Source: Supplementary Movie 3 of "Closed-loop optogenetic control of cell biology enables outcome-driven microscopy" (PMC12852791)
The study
The authors link live image analysis to patterned blue light, so the microscope segments cells, compares them with a preset goal and updates the illumination. They test this on cell migration and on nucleocytoplasmic transport.

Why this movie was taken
It tests control of several cells together, with a collision-avoidance system. HT1080 cells stably express an optogenetic construct (TIAM-tagRFP-SSPB with mVenus-iLID-CAAX); blue light recruits the RAC1 activator TIAM1 to the plasma membrane. Thymidine blocks division. Single panel: fluorescence in inverted grey (channel not stated); grey dotted lines, desired paths (two circles, one square, overlapping); purple outline, segmentation; blue sector, LED-illuminated region; yellow sector, 'searchlight', apparently the lookahead for other cells; dots, tracked centroids (orange or purple), accumulating. The light is normally aimed at the part of the cell nearest its next path point, and on the opposing side if a collision is predicted. A red exclamation mark is unexplained, probably a collision warning. Clock in h:min, 00:03 to 10:19; about 2 min per distinct frame (methods give 60 s acquisition). Scale bar 10 µm.

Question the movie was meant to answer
How do several cells, each assigned its own overlapping path, move under this control, and what happens when they come near each other?

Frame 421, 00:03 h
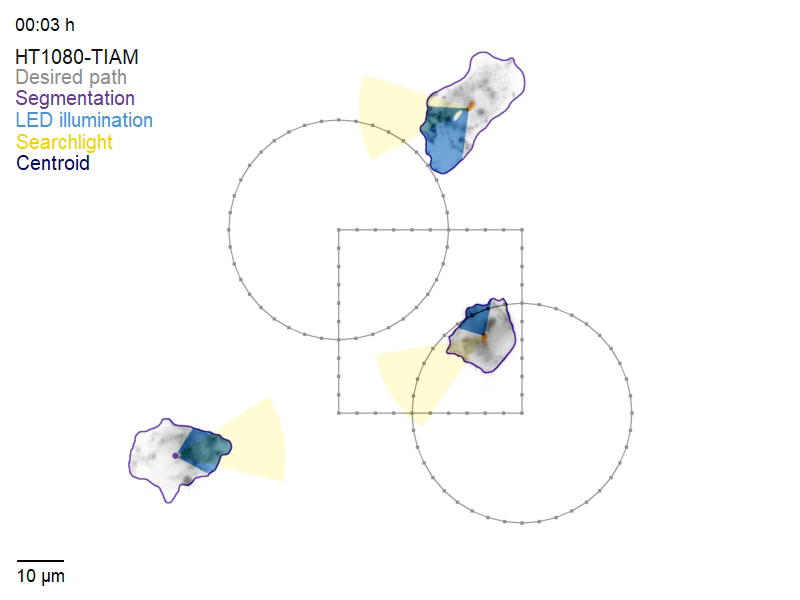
These are HT1080 fibrosarcoma cells whose direction of crawling can be biased by choosing where RAC1 is switched on. From other work, blue light opens iLID, which the CAAX tail anchors at the plasma membrane, so it captures SSPB and brings TIAM1 with it. TIAM1 loads RAC1 with GTP, and RAC1 drives Arp2/3-branched actin through the WAVE complex, pushing out a lamellipodium. Binding reverses within minutes in the dark, so the front must be re-lit as the cell moves. Thymidine keeps cells from rounding up to divide and losing that polarity. The experiment asks whether three cells can be steered on overlapping paths, and whether moving RAC1 activation to the opposite side can turn a cell before it meets a neighbour.

At 00:03 the cells are well separated, with no neighbour in any searchlight and no warning, so guidance is probably still purely toward the paths. The elongated upper cell is lit at the end touching the upper circle, the outlying cell on its blunt lobe facing the paths, and the compact central cell on one edge, where square and circle overlap. Centroid tracks are barely begun, so these shapes probably largely reflect pre-existing polarity. TIAM1 recruitment cannot be judged, because the channel is unstated and the light overlay covers the fronts.

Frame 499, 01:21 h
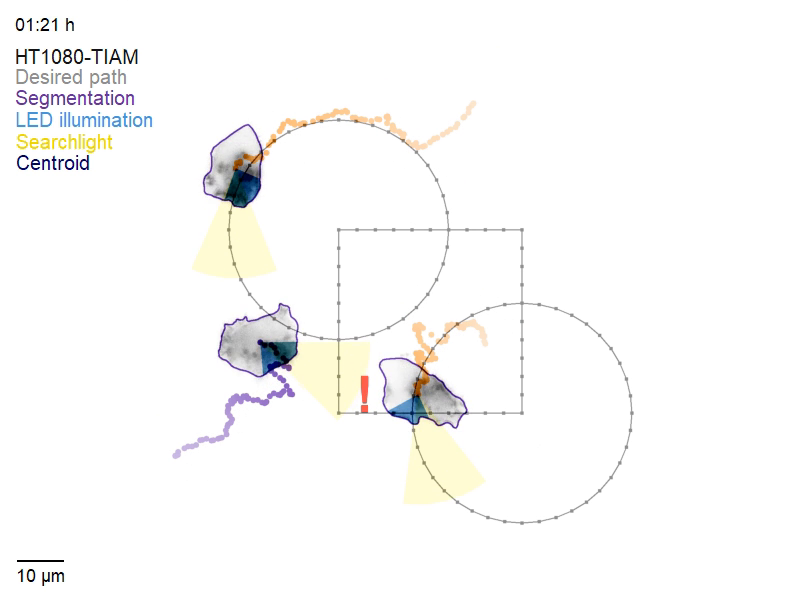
All three cells pull in and polarise within ten minutes of control starting, then steering works over tens of micrometres. By 00:13 the upper cell's footprint falls from about 300 to 130 µm² and the others shrink by roughly a third; the signal deepens as they shrink, as if the same protein is packed into a thicker body. RAC1 would be expected to spread cells, so rear retraction probably outruns protrusion. The upper cell then follows about a third of its circle at around 0.7–0.8 µm/min, with its lit sector shifting round the edge. This fits a front continually renewed by local RAC1 activity, though RAC1 is not shown. The central cell is less obedient: near 00:43 it extends an unlit protrusion away from the light, then withdraws it and moves down its circle, so endogenous polarity probably competes with the imposed signal.

The outlying cell advances toward the square until the central cell lies ahead and the warning appears. The light jumps to its far side at 00:57–01:01 and again at 01:13–01:19, when a lit lobe grows there. Between 00:55 and 01:27 its centroid moves about 8 µm toward that light, more sideways off its route than straight back, and no contact is seen. Opposite-side RAC1 activation explains this. The light faces the neighbour between the two pulses and again at 01:21, with the warning still showing.

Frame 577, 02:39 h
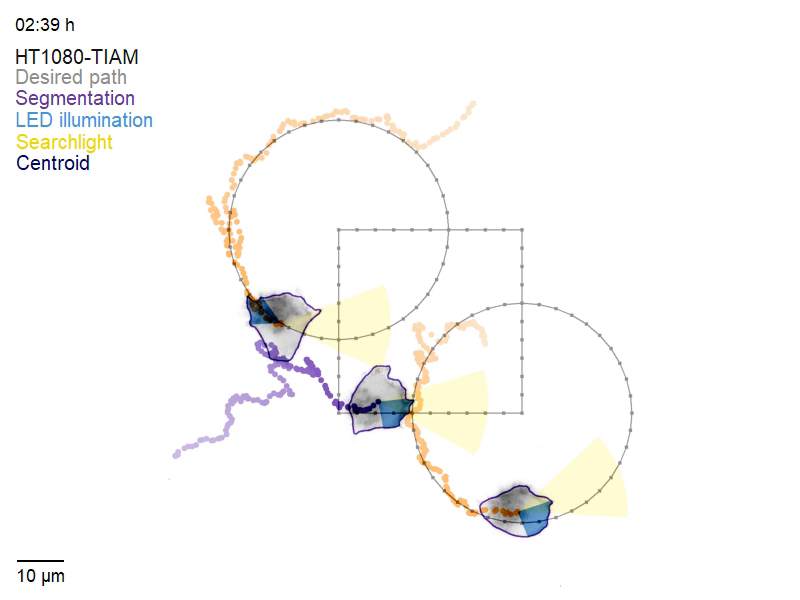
The controller now creates a queue: each trailing cell gives way while the cell ahead clears the path. The upper cell yields twice to the outlying cell. It is rear-lit at 01:33–01:39 and backs up and off its circle by about 7 µm, returns when the light does, then is rear-lit at 01:55–02:03 and backs up about 8 µm again, stretching toward its lit end. RAC1 activated at the old rear would explain this by starting a competing lamellipodium.

The outlying cell, itself briefly rear-lit at 01:31–01:33, gains about 10 µm by 01:49, then is rear-lit again at 01:55–01:59 and stalls until about 02:09. It then reaches the square and crawls along its lower side, lit at the front. The central cell, with nobody ahead, follows its circle at about 0.5 µm/min, clearing that route. No contact is visible.

Reversal depends on how long the opposing light lasts. When the upper cell is rear-lit only for two views, at 02:25–02:27 and 02:37–02:39, it does not retreat; between these pulses the light is back on its front, where a lit lobe extends and the cell gains a few micrometres. Established front polarity probably outlasts such short pulses.

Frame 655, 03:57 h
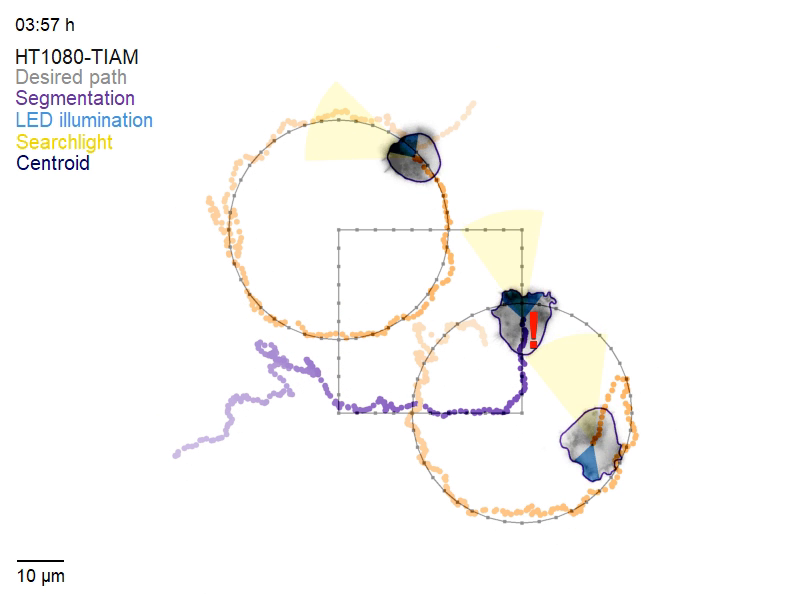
The cells now mostly obey the imposed front, and the one that retreats repolarises fully. The upper cell, front-lit again by 02:51, crawls about 65 µm and all but closes its lap. At 03:43 it has two forward lobes, but moves on toward the lit one, as if local RAC1 activity biases competing protrusions. The square-path cell turns its corner: once light shifts to its flank by 03:31, it broadens there and moves off at right angles, probably growing a new front while the old one withdraws.

Around 03:43 the lower-circle cell has the square-path cell in its searchlight and is lit at its rear. It has lost its pointed front and rounded up; by 03:57 a lit protrusion marks the new front, and its centroid has backed off roughly 15 µm, cutting inside its circle. That is about 1 µm/min, so retreat is true migration, not just stalling. The square-path cell, with no one ahead, stays front-lit and passes without visible contact.

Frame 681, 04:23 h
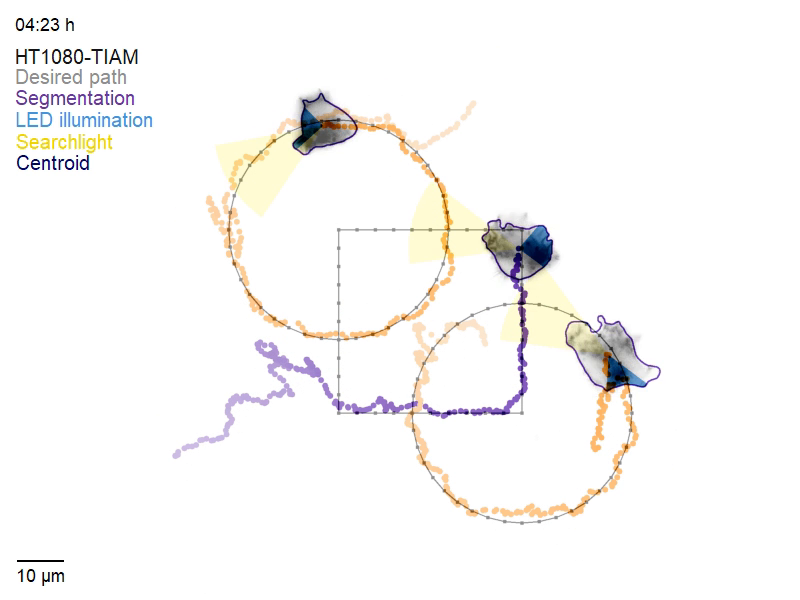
The lower-circle cell reverses again, this time from retreat to pursuit. By 04:01 its light is back on the path-facing side, and its body is drawn out toward it. By 04:11 the old retreat front has narrowed to a trailing tail, and by 04:23 the centroid has regained nearly 20 µm, about 0.7 µm/min. The light moves to its rear at 04:05–04:07, then again from 04:17 onward, staying there through 04:23 as the square-path cell slows ahead near its corner. Even so, the cell keeps gaining ground and pushes a broad unlit protrusion toward that neighbour, alongside one on its lit side. Two fronts probably compete while the newly restored polarity resists several minutes of opposing RAC1 activation. Roughly 13 µm still separates the cells.

The square-path cell covers about 14 µm. An unlit lobe pointing inward at 04:11 is gone by 04:15, but another extends along the square's top side by 04:23. The light is then on the opposite flank with no cell in its searchlight; why is unclear. The unobstructed upper cell stays front-lit and begins retracing its circle at about 0.8 µm/min, so repeated illumination has not visibly exhausted its response.

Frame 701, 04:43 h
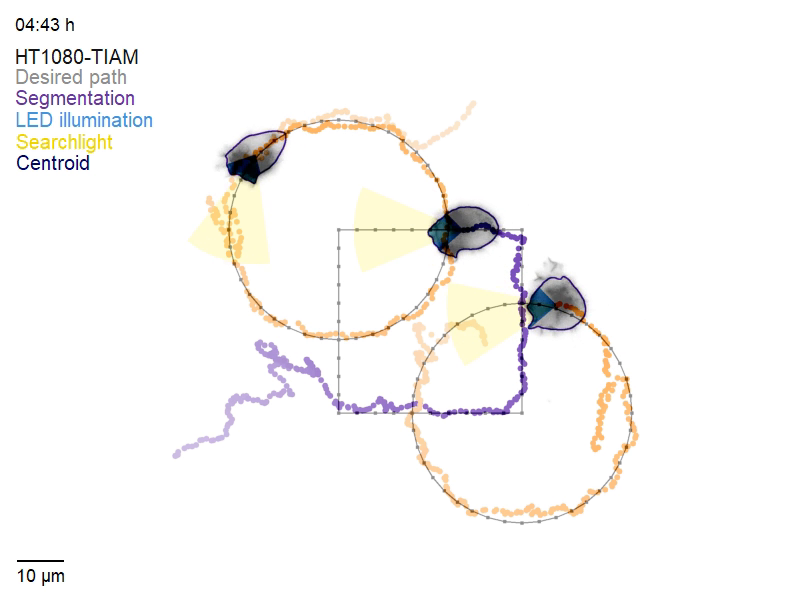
All three cells now settle into single-fronted migration, as the light stays on the path-facing edge. The square-path cell completes its second corner. Its opposite-flank light proves brief, back on the leading side by 04:25, and the cell then advances about 12 µm along the top side. An unlit spike on its outer side is withdrawn, leaving a compact body by 04:43. The upper cell likewise loses its outward spike by 04:35 and narrows into a teardrop, moving about 0.8 µm/min. Sustained RAC1 activity at one edge probably lets that front outcompete others, perhaps through membrane tension or rear RhoA contractility, neither measured here.

The lower-circle cell, rear-lit since 04:17, is still so at 04:27 yet keeps advancing, so about ten minutes of opposing light does not reverse it. Front-lit from 04:29 as its neighbour clears away, it gains about 16 µm overall, curving along its circle as its former tail is absorbed. A faint unlit protrusion persists outside the segmentation at 04:43, so competing fronts are not entirely suppressed. No contact is visible.

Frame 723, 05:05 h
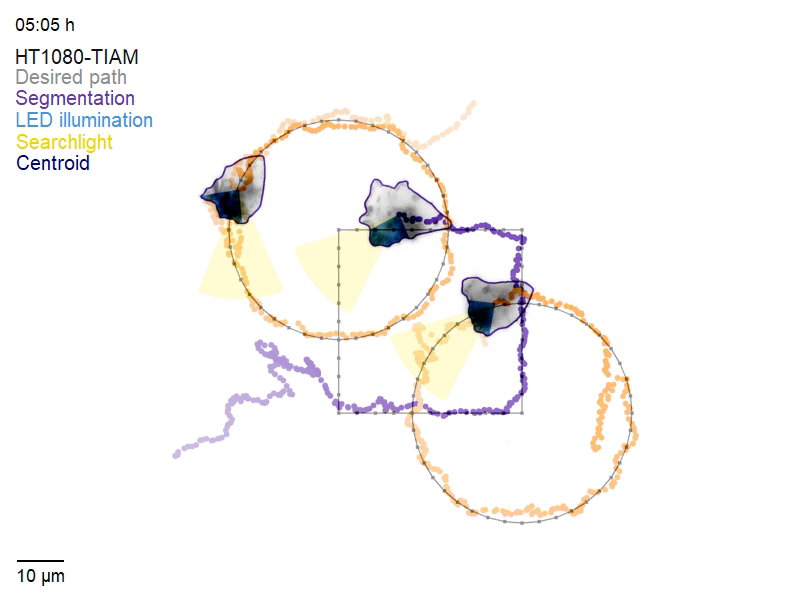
All three cells keep crawling toward their light, but two drift wide because unlit lamellipodia pull against the illuminated front. With no neighbour in any searchlight, this is a contest between fronts within each cell, not avoidance. From 04:51 the square-path cell spreads a ragged, unlit lobe off the path. Its centroid advances about 13 µm yet slips to that side, and the light moves to the path-facing flank to compensate. Endogenous RAC activity probably sustains the lobe. From about 05:00 its rear stays pinned in a pointed tail while the front advances, suggesting adhesions there release late.

The lower-circle cell absorbs the faint side protrusion noted earlier and also covers about 13 µm, crossing the square's side well after its neighbour has left. It too bulges off its circle, opposite the light. The upper cell slows to roughly 0.35 µm/min: it trails a thin tail around 04:59, retracts it by 05:05 and sends a pointed protrusion outward beside its lit front.

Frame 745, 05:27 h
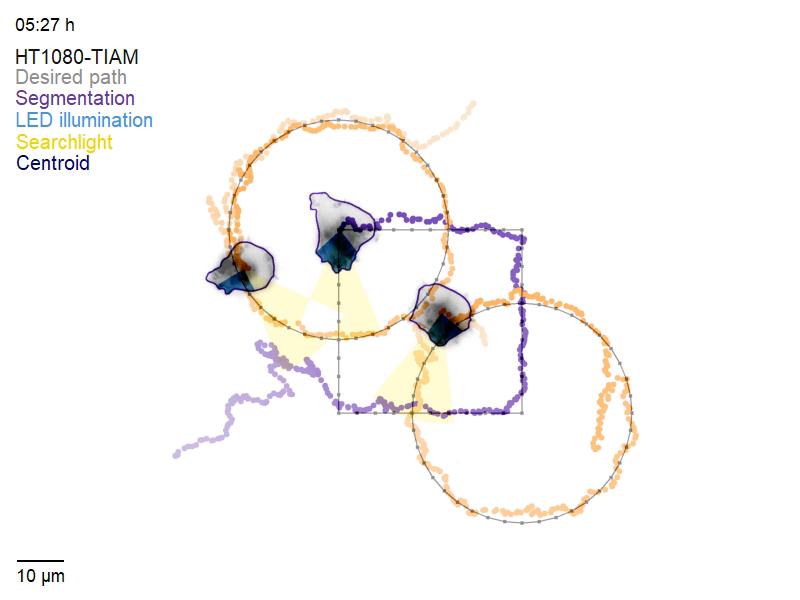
The square-path cell turns its third corner. It frees the rear that had been pinned, withdrawing the pointed tail into a compact body by 05:11, which fits delayed adhesion release. As the light settles on the edge facing the next side of the square, a lit front pushes that way, and by 05:27 it is well defined. Its centroid has gained about 13 µm. An unlit lobe remains on the opposite side, so the turn is incomplete and the older polarity probably still competes.

The lower-circle cell shows that tug-of-war more plainly: it advances about 12 µm but spreads an unlit lobe outward, drifting several micrometres off its circle, and the light swings to the circle-facing edge to correct it. The upper cell recovers to roughly 0.7 µm/min, shortening from elongated to rounded while keeping an outward lobe.

The upper and square-path cells' searchlights now overlap, yet neither contains the other cell, no warning appears and neither cell reverses. Converging headings alone therefore do not seem to trigger avoidance here.

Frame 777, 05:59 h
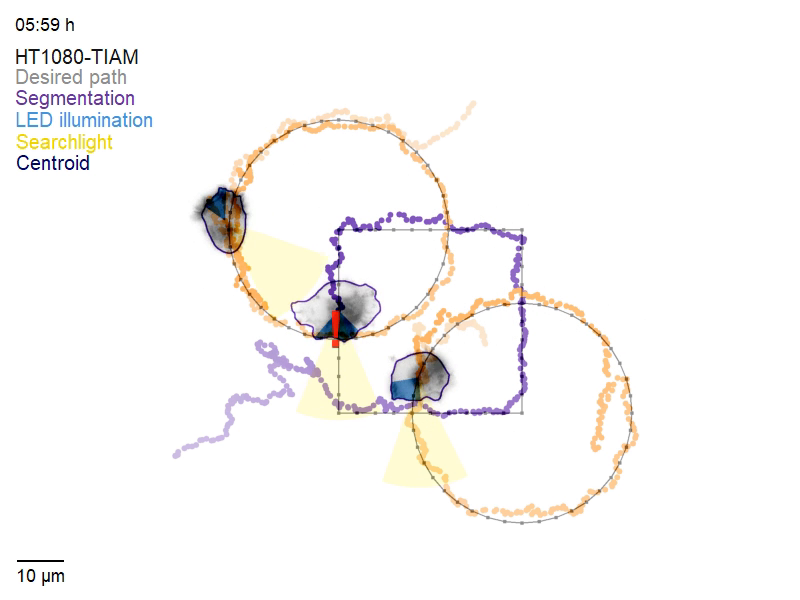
The upper cell gives way, and the square-path cell takes the crossing. By 05:39 the warning sits where the two paths intersect, the cells are about 7 µm apart, and the upper cell is lit on its far side. At 05:43 it is stretched between that lit end and its old front; the front then withdraws, leaving a compact oval. This fits RAC1 activity building a second lamellipodium while the first collapses. It backs up its circle by about 20 µm in 20 min, as fast as it advances forward. The shared heading at 05:27 was thus probably tolerated only while the cells were farther apart.

The square-path cell stays front-lit. Its unlit lobe stretches into a tail at 05:31 and retracts by 05:39, completing the turn. It then advances about 18 µm overall and spreads into a broad crescent. The lower-circle cell gains about 14 µm, loses its trailing corner and returns to its circle as the light shifts around its edge. No contact is visible.

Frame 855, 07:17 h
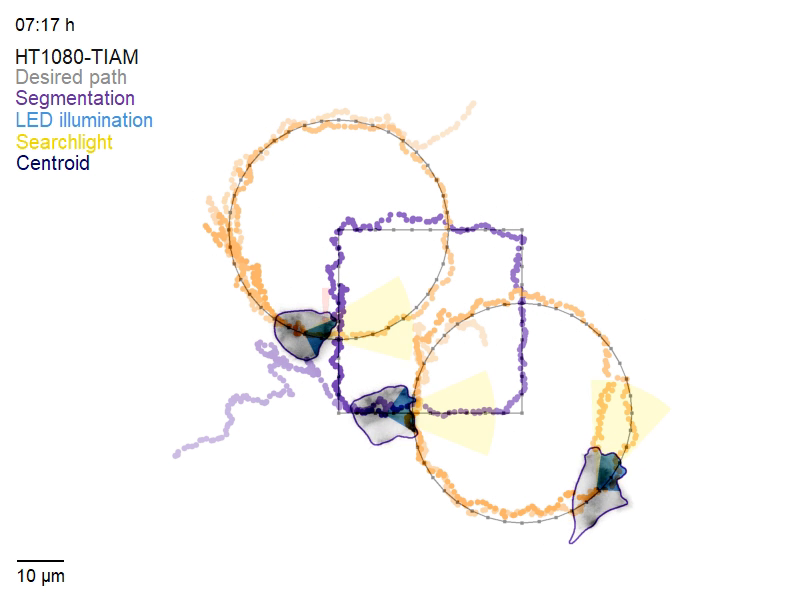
The avoidance chain now runs three deep: the lower-circle cell takes the crossing, the square-path cell gives way to it, and the upper cell waits. The square-path cell, with its neighbour at the edge of its searchlight, is rear-lit at 06:05–06:11 and its centroid backs off about 5 µm. Front-lit again from 06:13, it rounds up, creeps to the corner, turns and completes its lap, heading along the lower side by 07:17.

The upper cell responds differently this time: it is rear-lit in nearly every view from 06:03 to 06:35 yet does not retreat. It first drifts a few micrometres off its circle, then stretches between a dense lit end and a pale unlit front, and its centroid ends about 6 µm farther along its path. Two RAC fronts probably compete without either winning. After a front-lit spell at 06:37–06:41, the light alternates between rear and front until 06:57 and the cell only creeps forward. Front-lit from 06:59, it draws its rear into a tail and covers about 16 µm by 07:17. The unobstructed lower-circle cell crawls a little over 60 µm, near 0.8 µm/min.

Warnings fade only after light has returned to the front, so they mark a recent conflict rather than the current light. No contact is visible.

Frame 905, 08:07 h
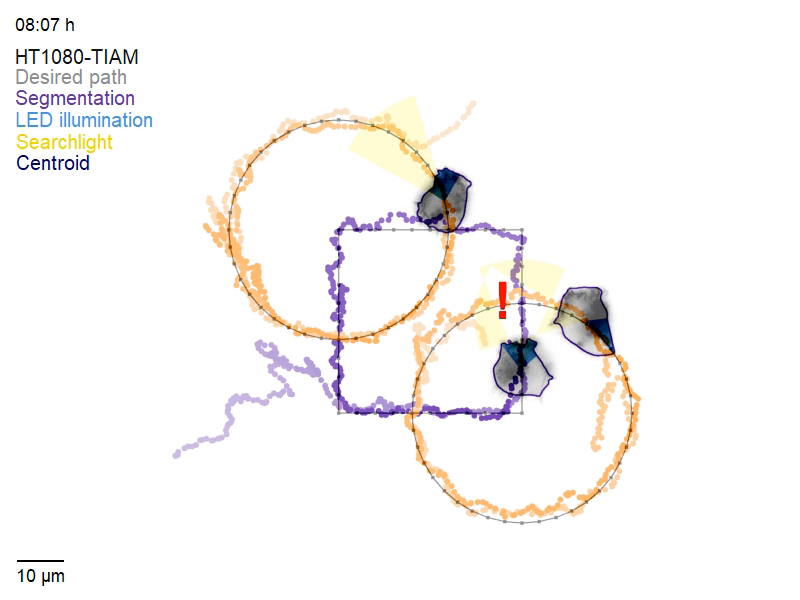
All three cells crawl freely until a new conflict brings back avoidance. With its path clear, the upper cell covers about 50 µm, near 1 µm/min, faster than most earlier stretches and after long rear-lit waits, so its RAC1 response is not visibly spent. Around 07:51–08:07 its leading edge is denser than its rear, beyond the light overlay; ruffled membrane or recruited TIAM1 could explain this, but the channel is unknown.

The square-path cell turns its second-lap corner. By 07:51 an unlit protrusion already points along the next side while the light still holds the corner-facing arm. The light then follows, the arm retracts, and a broad front forms by 08:07. Endogenous polarity here probably helps the turn.

The lower-circle cell advances nearly 40 µm, then is rear-lit at 08:07 under the warning, with the square-path cell several micrometres away and still front-lit. A point marks its lit rear, but no retreat shows yet. Overlapping searchlights at 07:51–07:59 again brought no warning. No contact is visible.

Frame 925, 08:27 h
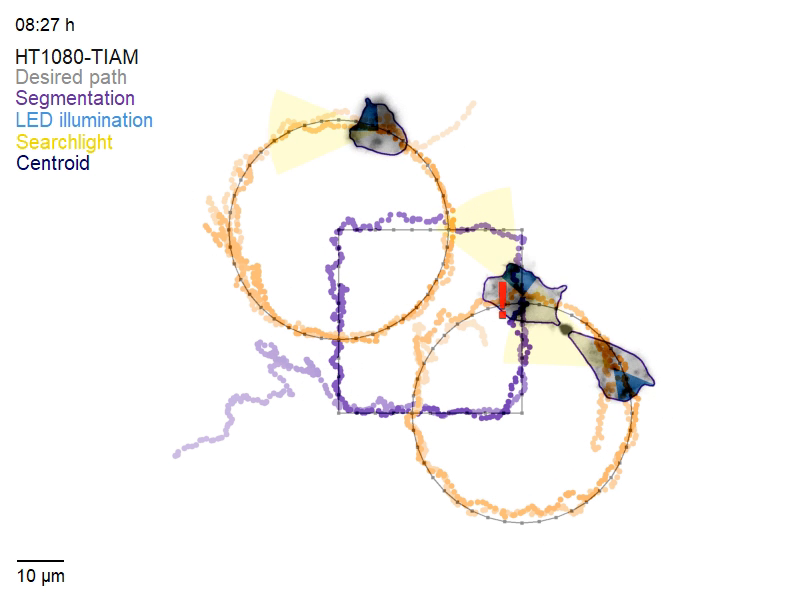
The lower-circle cell gives way again, but this time too late to avoid touching. Its unlit front keeps extending toward the square-path cell, and their outlines meet at 08:11–08:13, the closest approach so far. It stays rear-lit from 08:07 and a lit lobe grows at its far end, so its centroid backs off about 11–12 µm at 0.6 µm/min.

The old front does not retract cleanly. A dense patch stays almost fixed as the body withdraws, leaving a small knob between the cells by 08:23–08:27, outside both outlines. At 08:25–08:27 the square-path cell's trailing edge is drawn into a point aimed at this knob, which suggests that the two cells are attached there. Persistent adhesion of the knob to the substrate probably contributes too, because it barely shifts while both cells move away.

The square-path cell stays front-lit and is not visibly held back: it advances about 16 µm and crosses the circle as its light shifts side to side. Its slight sideways drift looks like path correction rather than repulsion. The unobstructed upper cell covers about 22 µm, with ragged protrusions at 08:23 resolving into one lit lobe.

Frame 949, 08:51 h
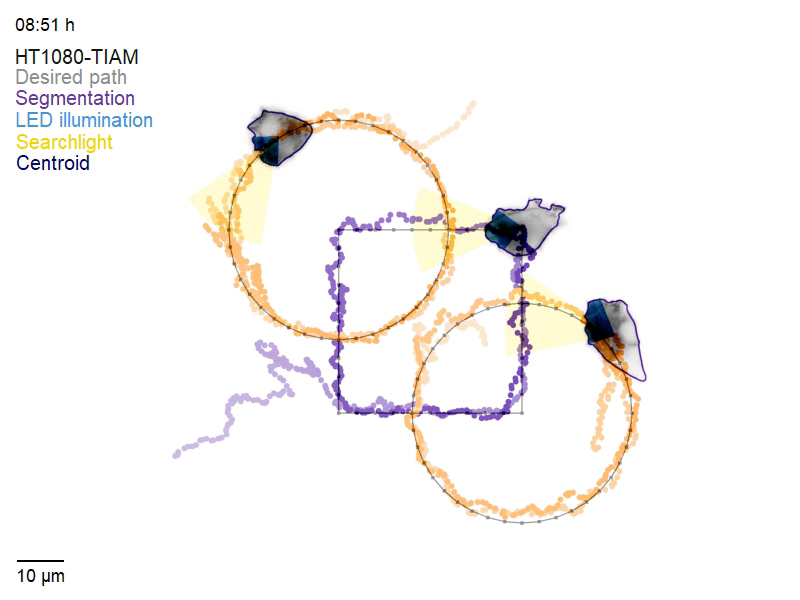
The conflict resolves: the square-path cell clears the crossing and the lower-circle cell resumes pursuit. The knob belongs to the retreating lower-circle cell, whose outline includes it on a narrow stalk at 08:31. The square-path cell's pointed corner still reaches toward it at 08:29; by 08:31 that point has been lost and only a faint thread links the two. The knob then springs back about 7 µm in two minutes and is absorbed by 08:35. That recoil fits a strand under tension breaking, so cell–cell attachment is likely, though a retraction fibre holding to the substrate could behave similarly. From 08:33 the light is on the path-facing edge; the cell rounds up, then advances about 11 µm by 08:51, with a pale tail trailing.

The square-path cell moves up about 15 µm and compacts at the corner. Light settles on its next-side flank from 08:39, and by 08:51 a lit lobe extends that way, while an unlit ragged lobe persists behind, so repolarisation is incomplete. The unobstructed upper cell covers about 22 µm, near 0.9 µm/min, its light shifting as the path curves.

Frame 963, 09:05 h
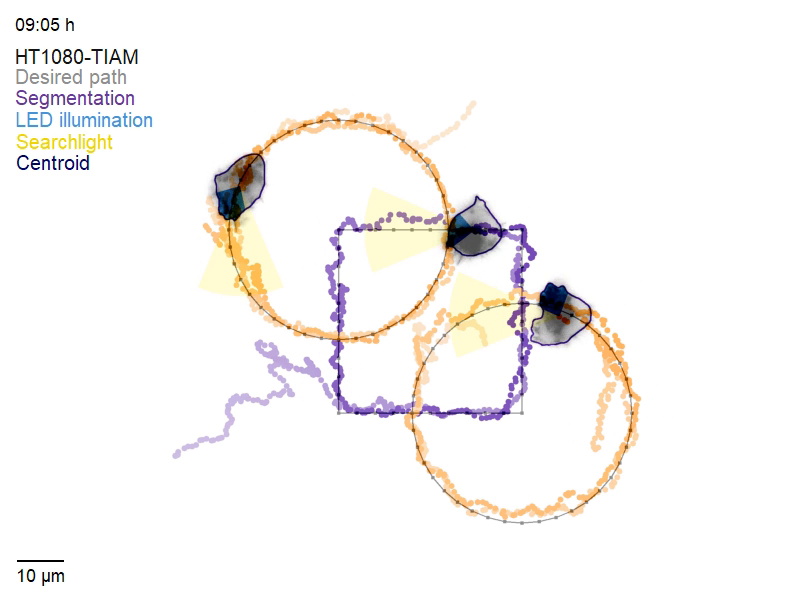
All three cells migrate without conflict, and the square-path cell completes its turn. The ragged lobe it had been trailing draws in by 08:59, leaving a compact, front-lit body with one outward point, and the cell advances about 10 µm along the top side. This is consistent with the new RAC1-driven front outlasting the older polarity.

The lower-circle cell pulls in its pale tail by 08:53, then trails a thin one on its outer side at 08:59 that is gone by 09:03, probably as late-releasing adhesions give way. It gains about 12 µm but spreads an unlit lobe inside its circle. The light has moved to the outer flank by 09:03, where a blunt lit lobe protrudes; the inner lobe is shorter by 09:05, though one step cannot establish a lasting retraction.

The upper cell covers about 13 µm, near 0.9 µm/min, despite rear light at 08:55 with no neighbour in its searchlight. The reason is unclear, but so brief a pulse apparently does not overturn an established front. No contact or warning is visible.

